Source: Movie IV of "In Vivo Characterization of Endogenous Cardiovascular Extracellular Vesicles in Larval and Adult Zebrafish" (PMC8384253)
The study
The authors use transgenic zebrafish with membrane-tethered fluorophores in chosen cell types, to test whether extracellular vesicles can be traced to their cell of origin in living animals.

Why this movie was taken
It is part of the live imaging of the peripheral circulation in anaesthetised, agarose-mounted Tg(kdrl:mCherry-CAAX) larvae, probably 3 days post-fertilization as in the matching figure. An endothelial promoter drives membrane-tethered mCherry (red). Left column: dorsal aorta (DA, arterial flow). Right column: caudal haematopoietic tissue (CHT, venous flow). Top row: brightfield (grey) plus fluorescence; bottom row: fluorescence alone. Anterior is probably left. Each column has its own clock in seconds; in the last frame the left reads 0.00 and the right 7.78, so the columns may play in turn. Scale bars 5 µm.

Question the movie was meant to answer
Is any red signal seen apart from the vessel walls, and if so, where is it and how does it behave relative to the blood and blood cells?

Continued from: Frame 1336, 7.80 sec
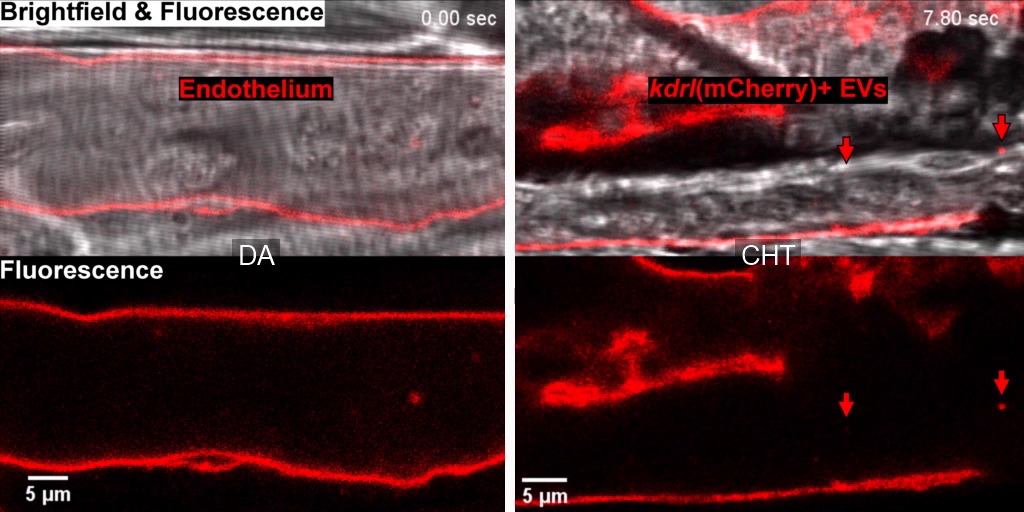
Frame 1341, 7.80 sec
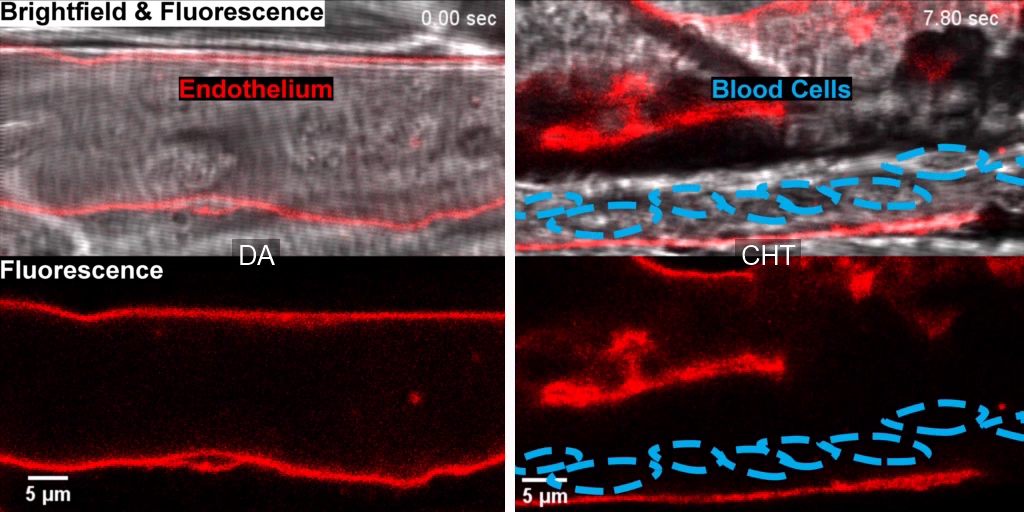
The caudal blood is held at the same instant, so nothing has moved. The authors now outline about eight blood cells, which shows how tightly this venous channel is packed. Most profiles are about 9–12 µm long but only 3–4 µm thick, consistent with flattened erythrocytes seen edge-on. They lie end to end and partly overlap, supporting the stacked arrangement over strict single file and leaving little plasma in view between them.

None of the outlined cells carries an mCherry rim, so the label again sits in small separate bodies. The brighter marked particle lies outside the outlines, at a notch between two cells. My earlier reading that it was free needs tempering: it clears the lens-shaped cell, but the next cell's edge is only about 1 µm away. The fainter one also lies just outside an outlined cell, at a similar distance. At such spacing, optical blur and overlapping depths cannot separate neighbouring plasma from attachment to a cell.

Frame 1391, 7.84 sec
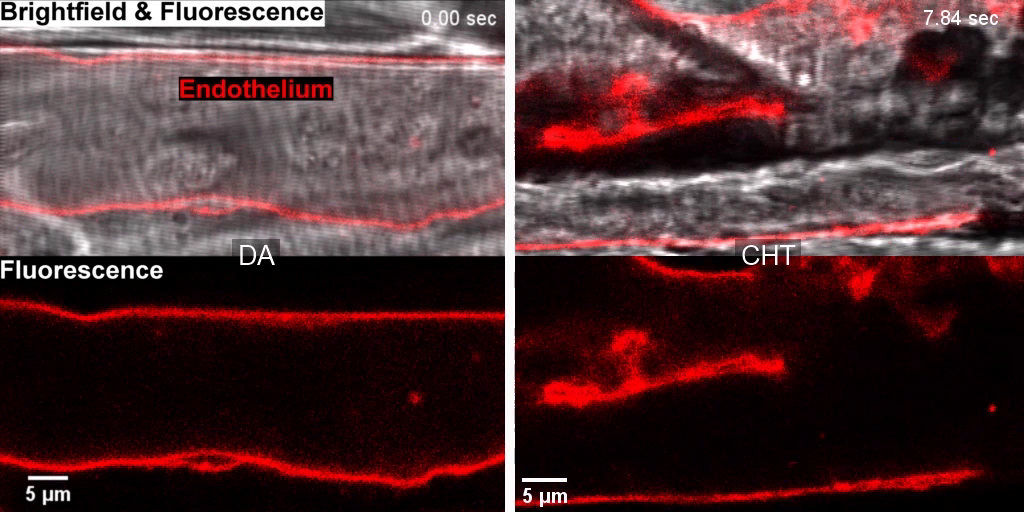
The caudal plexus is running again, and its brighter endothelial particle creeps toward the probable head end, with the returning venous blood. The compact mCherry spot moves about 1 µm in 0.04 s, roughly 25 µm/s, less than half the 60 µm/s of the particle that passed along the same edge at 7.40–7.64 s, while the endothelium stays fixed. It remains along the upper edge of the visible blood, where drag from the vessel wall or brief contact with it could slow a particle.

Two fainter spots now lie deeper among the blood, about 6 and 3 µm above the lower endothelial wall. The one nearer that wall was already just detectable in the held instant and has advanced nearly 3 µm, about 65 µm/s. The other could be the second marked particle after moving about 3 µm, or a new arrival. Both estimates rest on a single step near the noise, but they suggest that particles within the stream keep pace with it while the edge particle lags. The blood cells have changed from lens-shaped profiles to fine streaks that cannot be matched individually. The aorta is still held.

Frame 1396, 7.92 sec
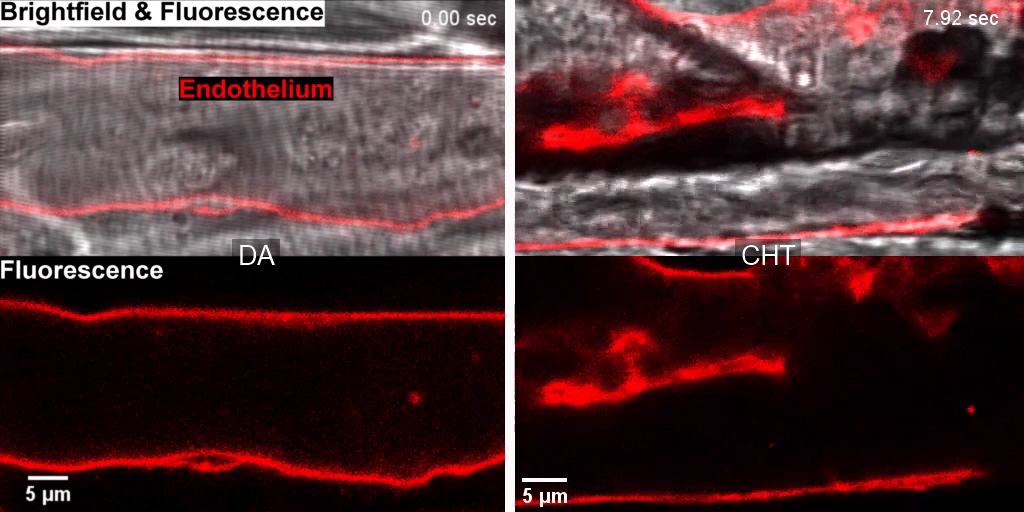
The caudal venous blood is carrying both endothelial particles in the same direction, probably headward, but at different speeds. In 0.08 s the brighter mCherry spot at the upper edge of the visible blood advances about 2.4 µm (30 µm/s), close to its earlier pace. If the fainter spot, about 4 µm deeper in the stream, is the same one as before, it advances nearly 6 µm (70 µm/s). A bright blood-cell edge lying between them shifts about 4.5 µm, though its match is less certain.

Speed rising away from the edge is what laminar flow would produce, as fluid near a wall is slowed by drag. That explains the brighter particle's creep without adhesion, and its steady movement argues against firm arrest, though brief contacts or rolling remain possible. The fainter particle keeps pace with the blood around it, so it may be in plasma or on a cell.

The endothelium stays fixed without visible budding, and the aorta is still held.

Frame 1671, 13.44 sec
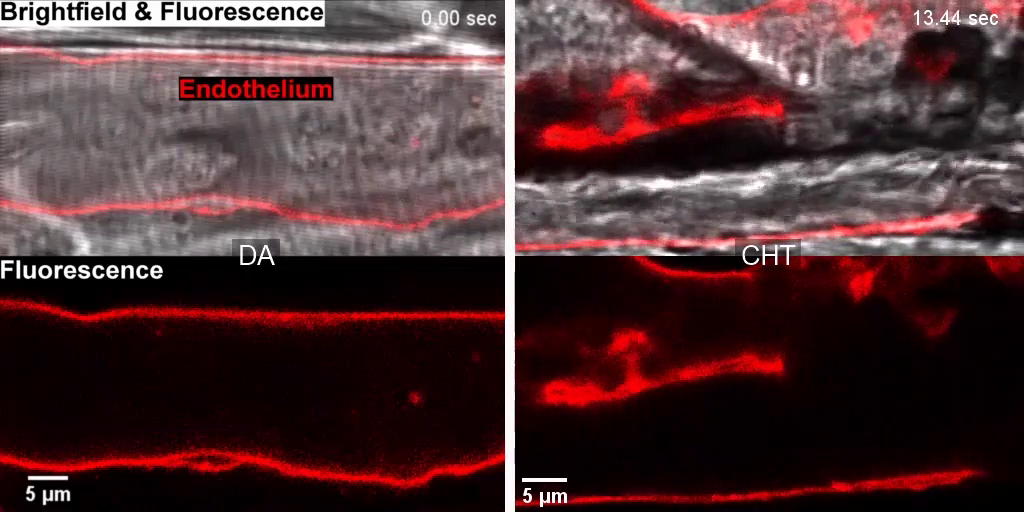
The caudal venous blood carries the bright edge particle right through the channel, so it was never held. Followed step by step, the compact mCherry spot keeps to about 25–45 µm/s until 8.4 s, then speeds up to about 65–85 µm/s and nears the headward end at 8.80 s, some 45 µm from its position at 7.92 s. It remains near the upper edge of the visible blood for most of this path, so it probably drifted away from the wall in depth or was caught by a faster pulse. Either way firm adhesion is excluded, although brief contact before 8.4 s is not.

The blood then brings a larger body bearing endothelial membrane. From 10.00 to 10.72 s a speckled patch several micrometres across travels headward about 34 µm just above the lower wall, at a steady 53 µm/s, with a smaller bright clump ahead of it at 10.64 s. Its size suggests a weakly labelled cell or a cell that has taken up label, though a vesicle cluster or fragment of a dying cell is possible. From 9.36 to 9.60 s a compact spot about 1 µm above the lower wall moves more slowly, about 40–45 µm/s.

Few distinct particles are seen from 11.52 s to now, so supply through this plane is intermittent. The endothelium stays fixed without visible budding. The aorta is still held.

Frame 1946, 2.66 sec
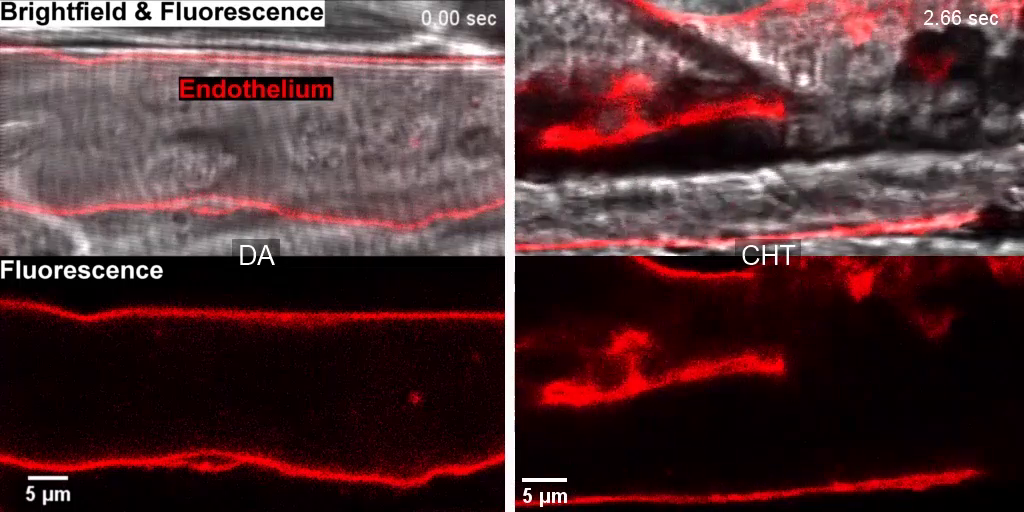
The caudal plexus keeps passing packed venous blood and, after a quiet stretch, another compact endothelial particle. From 15.36 to 15.76 s an mCherry spot travels headward about 31 µm through the stream at roughly 65–85 µm/s, a little above the usual pace of the blood, as expected away from the walls. Supply here is sparse and patchy, though the thin optical plane means others could be missed.

The clock then drops back to about zero. Faint particles near 2.2 and 2.4–2.5 s lie about 1 µm tailward of where they stood 0.02 s later in the first pass, and the blood pattern matches in the same way. These moments are therefore a replay and should not count as further observation time.

The blood cells show a dark, narrow profile beside grainy material at 14.32 s, a small lens at 0.82 s and tilted edges at 2.66 s, as expected of flattened cells turning while they flow. Those edges precede the smooth smear near 2.8 s by only about 0.14 s, so the smear need not mark a sustained fast phase.

The endothelium remains fixed without visible budding, and the aorta is still held.

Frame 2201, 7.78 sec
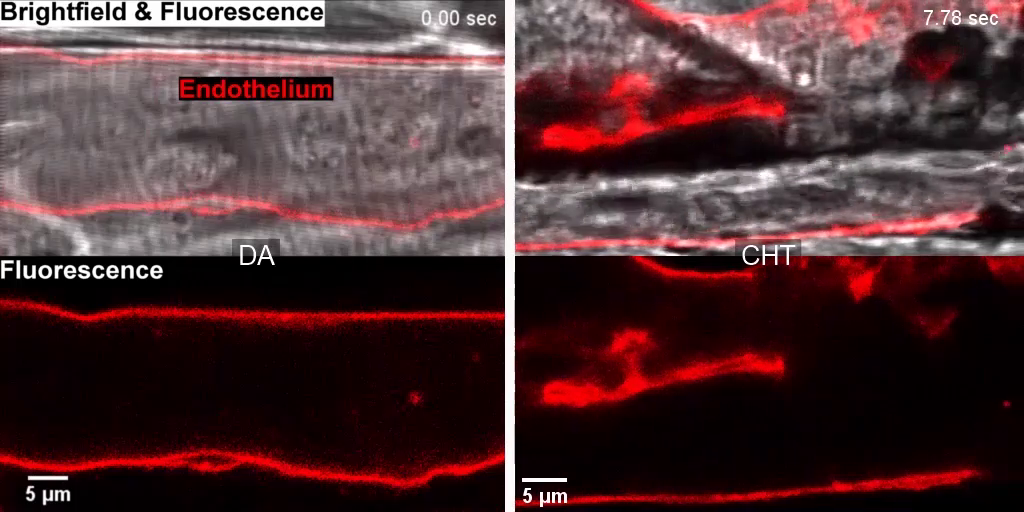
The caudal venous blood again brings the brighter endothelial particle in from the tailward, upstream side. This is the replay, 0.02 s before the authors' marked instant: the compact mCherry spot, about 0.7 µm across, sits at the tailward limit of view along the upper edge of the visible blood. It trails the earlier edge particle, which crossed from 7.38 to 7.62 s, so the two are separate bodies.

The replay repeats the same traffic 0.02 s apart from the first pass, which confirms it. The bright spot near 3 s moves with puncta that outline part of a rounded body. The particle of 4.82–5.22 s creeps just above the lower endothelial wall at about 30 µm/s, and a spot at 5.46–5.70 s continues at the same height and pace. If they are one, it hugged the wall for about 26 µm without stopping, which drag alone could explain. Between these passages, flattened cells turn and stack, from tilted, crescent-like edges at 3.54 and 4.42 s to lengthwise layers now.

The endothelium stays fixed without visible budding. Together, both vessels show mobile mCherry-bearing bodies apart from their walls, but the movie does not reveal their release or prove that each is a vesicle.

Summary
Endothelial cells line both vessels, and CAAX anchors mCherry to their membranes, so any membrane they shed stays labelled while blood carries it away. From 0.00 to 14.98 s, the aorta carried a continual succession of mCherry-bearing bodies, probably tailward. Most were compact spots of about 1 µm or less, from none to about six in view, without a steady trend. Their speed rose and fell about 1.4 times per second, between roughly 85 and 145 µm/s, as expected of a slow heartbeat. This is far below the 1,500–2,500 µm/s peaks measured in 2-day aortae (PMC1955438), so cardiac output is probably depressed. Cell-sized labelled bodies crossed at 4.26–4.58, near 6.9, at 11.62–12.10 and at 14.26–14.50 s.

The caudal plexus then ran. Tightly packed, probably flattened erythrocytes moved headward at a steadier 60 µm/s, with fewer particles. Compact ones crossed at 3.0, 4.84–5.16, 7.40–7.64, 7.72–8.80 and 15.36–15.76 s, and a speckled patch at 10.00–10.72 s. After 16.16 s the caudal sequence replays. Opposite travel in the two vessels fits arterial outflow and venous return. The endothelium stayed fixed, with no visible budding.

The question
The movie answers this largely. It clearly shows mCherry signal apart from the walls in both vessels, moving with the blood. Aortic particles lie at all depths across the lumen. Caudal particles lie along both edges of the stream and within it; those near a wall may creep at 25–30 µm/s (4.84–5.16 and 7.80–7.92 s), while those in the stream reach 65–85 µm/s (15.36–15.76 s).

Many particles pass clear of resolved cells, best seen at 4.00–4.18 s, when one outruns a blood cell. Others travel with a cell: over 28 µm at 6.82–7.14 s and over 23 µm at 14.34–14.50 s, which supports attachment in those cases. Most blood cells show no label, but a few do. The movie does not show release, or prove that each compact body is a vesicle rather than a fragment.

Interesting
First, some cells in the blood carry endothelial label: a rounded body ringed with puncta (4.26–4.58 s), an oval cell with a bright cap (11.62–12.10 s) and a cell with a weak haze (14.26–14.50 s). I am confident they exist, but not what they are. Another movie of this study shows a macrophage in a vessel with labelled intracellular compartments, so uptake is plausible. Dying endothelial cells, or blood cells born from haemogenic endothelium (PMC11136496), are alternatives. A macrophage reporter, a blood stem cell reporter and Annexin V would separate them.

Second, caudal particles near a wall lag the blood. The bright edge particle moved at 25–45 µm/s until 8.4 s, then sped up to 65–85 µm/s and left, so firm adhesion is excluded; wall drag probably suffices, with brief contact possible. In other zebrafish work, caudal-vein scavenger endothelium clears injected nanoparticles through Stabilin-2 (PMC9665412). Compare particles with inert beads at matched depths, and repeat in stabilin-2 mutants.

Third, the aortic ventral wall keeps a small lens of split membrane throughout. It is probably one cell's nuclear region, though a haemogenic cell is possible. A nuclear marker, a runx1 reporter and imaging over hours would distinguish them.

